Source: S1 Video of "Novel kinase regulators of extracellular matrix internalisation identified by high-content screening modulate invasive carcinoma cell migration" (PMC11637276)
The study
The authors grow cancer cell lines on fluorescently labelled matrix (collagen I, Matrigel or cell-derived matrix), image its uptake, and use an siRNA screen of kinases and phosphatases, plus inhibitors, to look for genes that control it.

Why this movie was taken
It tests a pH-sensitive dye as a readout for live imaging. MDA-MB-231 human triple-negative breast cancer cells, with no knockdown or drug mentioned, were seeded on 1 mg/ml collagen I carrying two dyes. Green is NHS-fluorescein, which marks the collagen and can be dimmed by acid. Magenta is pHrodo, also on the collagen, which brightens as pH falls; overlap looks white. The cells themselves carry no separate label. Cells adhered for 30 min, then were imaged every minute for 5 h (63x oil, Airyscan). This file is a single-panel, 12-frame close-up; the printed clock runs from 0 to 11 min, and its zero may not be the start of the full recording. Scale bar 2 µm.

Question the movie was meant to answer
Do the green and magenta signals of the labelled collagen change over time, and if so where and how quickly?

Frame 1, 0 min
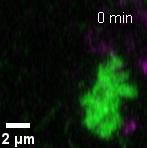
MDA-MB-231 breast cancer cells bind collagen I, mainly through integrins, and in other work they have been shown to take matrix into vesicles that mature into late endosomes and lysosomes. There the proton pump V-ATPase lowers the pH from about 7.4 outside to roughly 5, which activates the proteases that digest the cargo. The two dyes turn that route into a readout: collagen at neutral pH should show fluorescein with little pHrodo, while collagen in an acidic compartment should gain pHrodo and lose fluorescein. The experiment asks whether one piece of collagen can be caught making that switch, and how fast.

At this moment a collagen aggregate about 7 µm long, ragged and lobed, is strongly fluorescein-positive with almost no pHrodo, so its surroundings are close to neutral. It could still lie outside the cell, or sit in a newly formed compartment that has not acidified; with no membrane label, the frame cannot separate these. Around it, mostly on one side, lie small pHrodo-positive spots of a micrometre or less with little fluorescein. These are probably endosomes or lysosomes holding collagen taken up earlier, which would place a cell with working acidic compartments right beside the aggregate.

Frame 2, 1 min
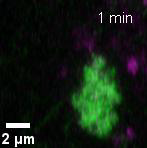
The collagen aggregate has probably begun to acidify while it is moved and compacted. Its pHrodo signal nearly doubles within the minute, at the upper end, middle and base alike, while fluorescein falls by about a tenth. The two dyes change in opposite directions, as expected if protons enter a sealed compartment; a focus change should have moved both the same way. pHrodo is still weak, so any pH drop is small, and a single interval needs confirmation: if this is acidification, the gain should be kept.

The upper part shifts about 1 µm or slightly more while the base moves less than half as far, and the arm on one side draws in, so the area of the aggregate shrinks by almost a tenth. A faint collagen strand nearby stays put, so this is not stage drift. Several pHrodo-positive spots beside the upper part shift by a similar distance in the same direction, as expected if the cell carries both together. Actomyosin contraction or membrane flow could supply the force, either on an internal compartment or on collagen gripped at the surface. The shared motion favours a physical link to the cell, but does not by itself prove uptake.

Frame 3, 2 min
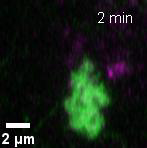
The collagen aggregate is probably still acidifying, slowly, as the cell carries it. The pHrodo gain of the previous minute has not reversed: the signal rises by roughly another quarter, while fluorescein returns to its starting level. Part of the fluorescein dip at 1 min was therefore probably focus or noise, but the pHrodo rise relative to fluorescein has held and grown slightly. The collagen remains mainly fluorescein-positive, so its surroundings have probably moved only a little from neutral.

This time the whole aggregate moves, base included, by about 1 µm, while the faint collagen strand beside it again stays put. It keeps its lobed outline and narrows only slightly, so it travels largely as one piece, as expected for a bundle pulled by actomyosin or carried in a compartment by cytoskeletal flow.

Nearby pHrodo-positive spots move the same way. The brightest group travels slightly farther, ending under 1 µm from the aggregate's upper flank with a small bright point at its leading end. These are probably acidic endolysosomes approaching, and fusion could deliver V-ATPase and protons, but a dark gap remains and no contact or transfer is visible.

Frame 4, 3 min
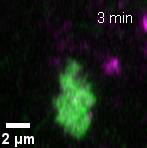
The cell is probably still transporting the collagen aggregate, whose pHrodo signal creeps up for a third interval. The gain is small, about a tenth, but it adds to the earlier ones, so pHrodo in the collagen is now more than twice its starting level while fluorescein is undimmed. A steady rise through the whole aggregate, slightly weaker at its base, fits slow proton entry better than noise, although the collagen still looks mainly fluorescein-positive.

Top and base move together by about 1 µm, in the same direction as before, and the lobed outline is largely kept. Several dim pHrodo-positive spots near its upper end shift by a similar amount, which strengthens the case that the cell's cytoskeleton or membrane flow carries them together.

The brighter pHrodo-positive group, probably endolysosomes, gathers into a more compact cluster but moves only about half as far, so its gap to the aggregate widens to more than 1.5 µm. The approach suggested at 2 min therefore did not continue, and this cluster looks free to move independently.

A tiny pHrodo-positive spot now sits on the aggregate's lower flank. It could be a docked acidic vesicle or a local start of stronger acidification, but chance overlap or noise is equally possible.

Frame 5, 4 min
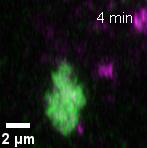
The collagen aggregate goes on acidifying as the cell carries it in one piece, and a small acidic vesicle appears to travel along its side. pHrodo in the collagen rises by about a fifth, to roughly three times its starting level, and by now it is similar at the top, middle and base and on both flanks. Fluorescein stays bright, so any pH drop is still partial. A rise kept over four minutes and spread through the whole aggregate suggests that the collagen already shares one compartment, rather than receiving protons from a single neighbour.

The aggregate moves another 0.8 µm or so in the same direction with its lobes preserved. The dim pHrodo-positive spots near its upper end and the brighter cluster move a similar distance, so that cluster keeps its gap of about 1.6 µm and shows no sign of fusing.

The tiny pHrodo-positive spot noted at 3 min is probably the one now brighter and beside the aggregate's base, more than 1 µm farther down its flank. If so, it is a separate endosome or lysosome sliding past, rather than collagen acidifying in place, though a different vesicle could have come into focus.

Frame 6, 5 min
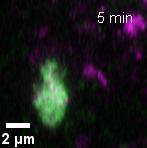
Acidification of the collagen aggregate speeds up while the cell carries and compacts it. pHrodo rises by nearly a third in this minute, the largest gain since the first interval, to about four times its starting level. A pale mix of both dyes now spreads through the upper and middle parts, with the base lagging. Fluorescein neither dims nor brightens, so focus explains this poorly. Proton pumping into a sealed compartment would look like this, and the unevenness could reflect how densely the collagen is packed or where protons enter.

The aggregate moves a little over 1 µm and becomes narrower and smoother in outline, losing about 15% of its visible area. A membrane or the surrounding cytoskeleton may be packing it, or it may have rotated. The pHrodo-positive cluster beside it, probably endolysosomes, travels a similar distance and resolves into a rounded body and an elongated one. Its gap to the collagen persists, so no fusion with it explains the pHrodo gain. The small acidic vesicle is no longer at the aggregate's base; a dimmer spot farther away may be the same one, which would fit passing rather than stable docking.

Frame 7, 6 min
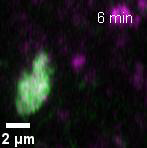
The cell is probably swinging the collagen aggregate round as it carries it, while the collagen continues to acidify more slowly. The base travels roughly 2 µm while the top moves about 1 µm, so the bundle tilts as well as shifts. Uneven pull from actomyosin or cytoskeletal flow could do this. A narrow upper arm and a broad lower body stand out again, so rotation contributes to the changing outline. The visible area has nevertheless shrunk in every interval, from about 20 to 11 µm², which makes lasting compaction likely too.

pHrodo rises by only about a tenth this time, after the jump at 5 min, and the pale mix of both dyes now reaches the upper tip and parts of the base. The gain has never reversed since 1 min, which favours slow proton entry over a focus artefact, but fluorescein is undimmed, so acidification is still partial.

The rounded pHrodo-positive body, probably an endolysosome, moves just over 1 µm the same way without closing its gap. Its elongated neighbour fades to a faint trace, perhaps by leaving focus, and no fusion with the collagen is visible.

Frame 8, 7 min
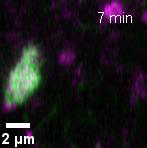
An acidic compartment now touches the leading lower end of the collagen aggregate, and pHrodo in the collagen rises slightly again. The pHrodo-positive spot, about 1 µm across, lies where there was no bright spot a minute ago. It is pale where it meets the collagen, so the two signals overlap. It is probably an endosome or lysosome that the aggregate reached or that moved into focus. Docking, early fusion or stronger acidification of the collagen's own tip would look similar, and one frame cannot separate these.

The pale mix of both dyes fills most of the aggregate and the base has caught up with the middle; only the rim of the far flank still looks mainly fluorescein-positive. This continues the slow proton entry of the earlier minutes, but no fluorescein loss has followed.

The cell probably still carries the aggregate, now tapered and smoother, which moves just over 1 µm, its path bending further away from its original heading. The rounded pHrodo-positive body moves a similar distance and stays about 1.4 µm away. A more distant patch shifts differently, so the motion is not simple whole-field drift.

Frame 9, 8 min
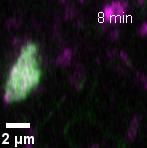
The cell has nearly stopped transporting the collagen aggregate, while the acidic spot stays at its lower tip. After moving about 1 µm or more in most earlier intervals, the aggregate shifts only about 0.3 µm. The small step is roughly at right angles to its first heading: the original component of the motion has stopped and only the sideways one remains. The rounded pHrodo-positive body also hardly moves, though it becomes dimmer and more diffuse, probably by changing shape or leaving focus. A shared pause fits both being carried by the same cytoskeletal or cell movement.

The pHrodo-positive spot is smaller but still overlaps the tip in a second frame, having moved roughly with it. That makes chance passing less likely and favours a docked endolysosome or local acidification of the tip. pHrodo in the rest of the collagen again rises by under a tenth, and it does so broadly, in the middle and along the outer flank as well as the base, so this spot need not be the proton source.

Fluorescein remains strong. Any acidification is therefore still partial, and it continues although transport has paused.

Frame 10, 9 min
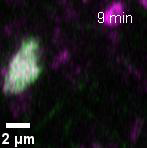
The collagen aggregate acidifies further, in one of the larger steps of its gradual rise. pHrodo increases by about an eighth with no change in fluorescein, so a focus change explains this poorly. The aggregate turns whiter through the middle and along its outer flank, while the upper end and parts of the rim stay more fluorescein-rich. V-ATPase pumping protons into a sealed compartment around the collagen would fit, and the steady rise since 1 min strengthens the case for uptake. Fluorescein is still strong, so the pH has probably fallen only part of the way.

The acidic spot on the lower tip is no longer distinct, and the tip is only pale. The spot may have merged, dispersed or left; a faint pHrodo-positive spot about 2 µm away, beside the outer flank, could be the same one. The strongest mixing lies away from the tip, so fusion there is not shown as the cause.

Transport stays slow: the aggregate moves about 0.6 µm along the new heading, at right angles to its first one. The neighbouring acidic body, now elongated, barely moves, and its gap to the collagen narrows to about 0.9 µm.

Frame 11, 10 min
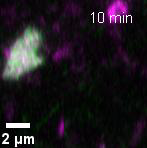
The collagen aggregate is probably still acidifying, and the pHrodo gain now reaches its upper end. That end lagged a minute ago and is now almost as pale as the middle and base, although the average pHrodo gain is small, about a twentieth. Fluorescein persists, most visibly along the notched flank facing the neighbouring acidic body. A proton source within the compartment's own membrane, such as V-ATPase, would fit this even spread better than delivery from that neighbour, which lies opposite the most fluorescein-rich flank and still does not touch the collagen.

Transport picks up again: the whole aggregate moves about 1 µm, continuing the sideways heading taken since 8 min, while the faint collagen strand stays put. The neighbouring body shifts less than half as far, so the two are not rigidly linked, and its gap narrows slightly to about 0.75 µm.

On the opposite flank, a pHrodo-positive spot has moved roughly 1.5 µm the same way, brightened, and now abuts the collagen. It is probably an endolysosome making contact, perhaps the one formerly at the tip, but fusion is not visible.

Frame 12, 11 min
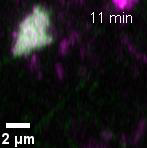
The cell moves the collagen aggregate faster than in any earlier interval of the movie, while the collagen stays only partly acidified. The whole aggregate travels about 2 µm, and its heading bends a little beyond a right angle from the first one. Its tapered outline is largely kept but the notch becomes shallower, perhaps by packing or slight rotation. The small pHrodo-positive spot on its outer flank travels nearly as far, which favours a tethered endolysosome, though it is dimmer and fusion is not visible. The neighbouring acidic body, if correctly matched, moves about 1 µm in the same direction, as if the cell's contents advance together but are only loosely coupled.

The mixed signal is now even from top to base, including along the formerly fluorescein-rich notched flank, and pHrodo is only slightly higher than a minute ago. Over the movie, pHrodo within the collagen rises in every interval, to about six times its starting level, with the largest steps in the first minute, at 4 to 5 min and at 8 to 9 min. This probably reports proton pumping into an internalised compartment. Fluorescein persists and no membrane is labelled, so full acidification, digestion and the moment of uptake remain unshown.

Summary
In other work MDA-MB-231 cells take up collagen I, strongly dependent on macropinocytosis, and deliver it to lysosomes for digestion (PMC10791009). Here a roughly 7 µm collagen aggregate begins near neutral pH, rich in fluorescein and almost free of pHrodo. Nearby pHrodo-positive spots are probably endolysosomes holding earlier cargo. From the first minute pHrodo rises in every interval, reaching about six times its starting level at 11 min, while mean fluorescein stays nearly constant. Meanwhile the cell probably carries the aggregate about 6 µm by 6 min while a collagen strand stays put. The path then bends, transport slows to about 0.3 µm at 7–8 min, and it speeds up to 2 µm per minute, roughly at right angles to the first heading. The likely cause of the pHrodo rise is proton pumping into a sealed compartment, which would mean that the cell has internalised the collagen. Neither digestion nor the uptake step is seen.

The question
Largely answered for pHrodo, not for fluorescein. The same moving aggregate gains pHrodo steadily over about 10 min, half of it by 4–5 min, with the largest steps at 0–1, 4–5 and 8–9 min. The gain is broad from the start, lags at the base at 5–6 min and at the upper end at 9 min, and is even at 11 min. The companion S2 Video contains this same field at 235–246 min. There the signal is flat for about 50 min beforehand, begins to rise at this movie's first interval and keeps rising for about 10–15 min after its end. Onset is therefore abrupt and the rise takes minutes, similar to *Dictyostelium* phagosomes, which acidify 5–6 min after uptake (PMC2796722). Fluorescein does not clearly fade per area, so the expected full switch is not shown. One aggregate, no membrane label and no pH calibration leave location, final pH and typical speed open.

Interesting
1. The aggregate's visible area falls by half, from about 20 to 10 µm², in nearly every interval, and its summed fluorescein halves too, while summed pHrodo almost triples. The cell may compact collagen while acidifying it, concentrating fluorescein and masking its quenching; compaction alone cannot raise pHrodo relative to fluorescein. Confidence in compaction is moderate because rotation or focus could contribute. Test with 3D stacks, a pH-insensitive collagen dye and myosin inhibition.

2. Small pHrodo-positive spots touch the collagen at 7–8 min (lower tip) and 10–11 min (outer flank), and move roughly with it. They could be endolysosomes docking, or locally acidic collagen. Both contacts come after most of the pHrodo gain, so they cannot have started it. Coupled motion is moderately certain; fusion is unproven. Test with LAMP1 and membrane labels, and with bafilomycin to ask whether pumping is needed.

3. The change of heading is probably the whole cell turning. The neighbouring acidic body pauses with the aggregate at 8 min and moves in its direction at 11 min, and in S2 Video the aggregate travels on for more than 15 µm alongside the spots of a faintly pHrodo-positive cell. pHrodo keeps rising through the pause, so acidification does not depend on transport speed. Confidence in the turn is high, in whole-cell movement moderate. Test by imaging the cell outline, actin and microtubules in many cells.

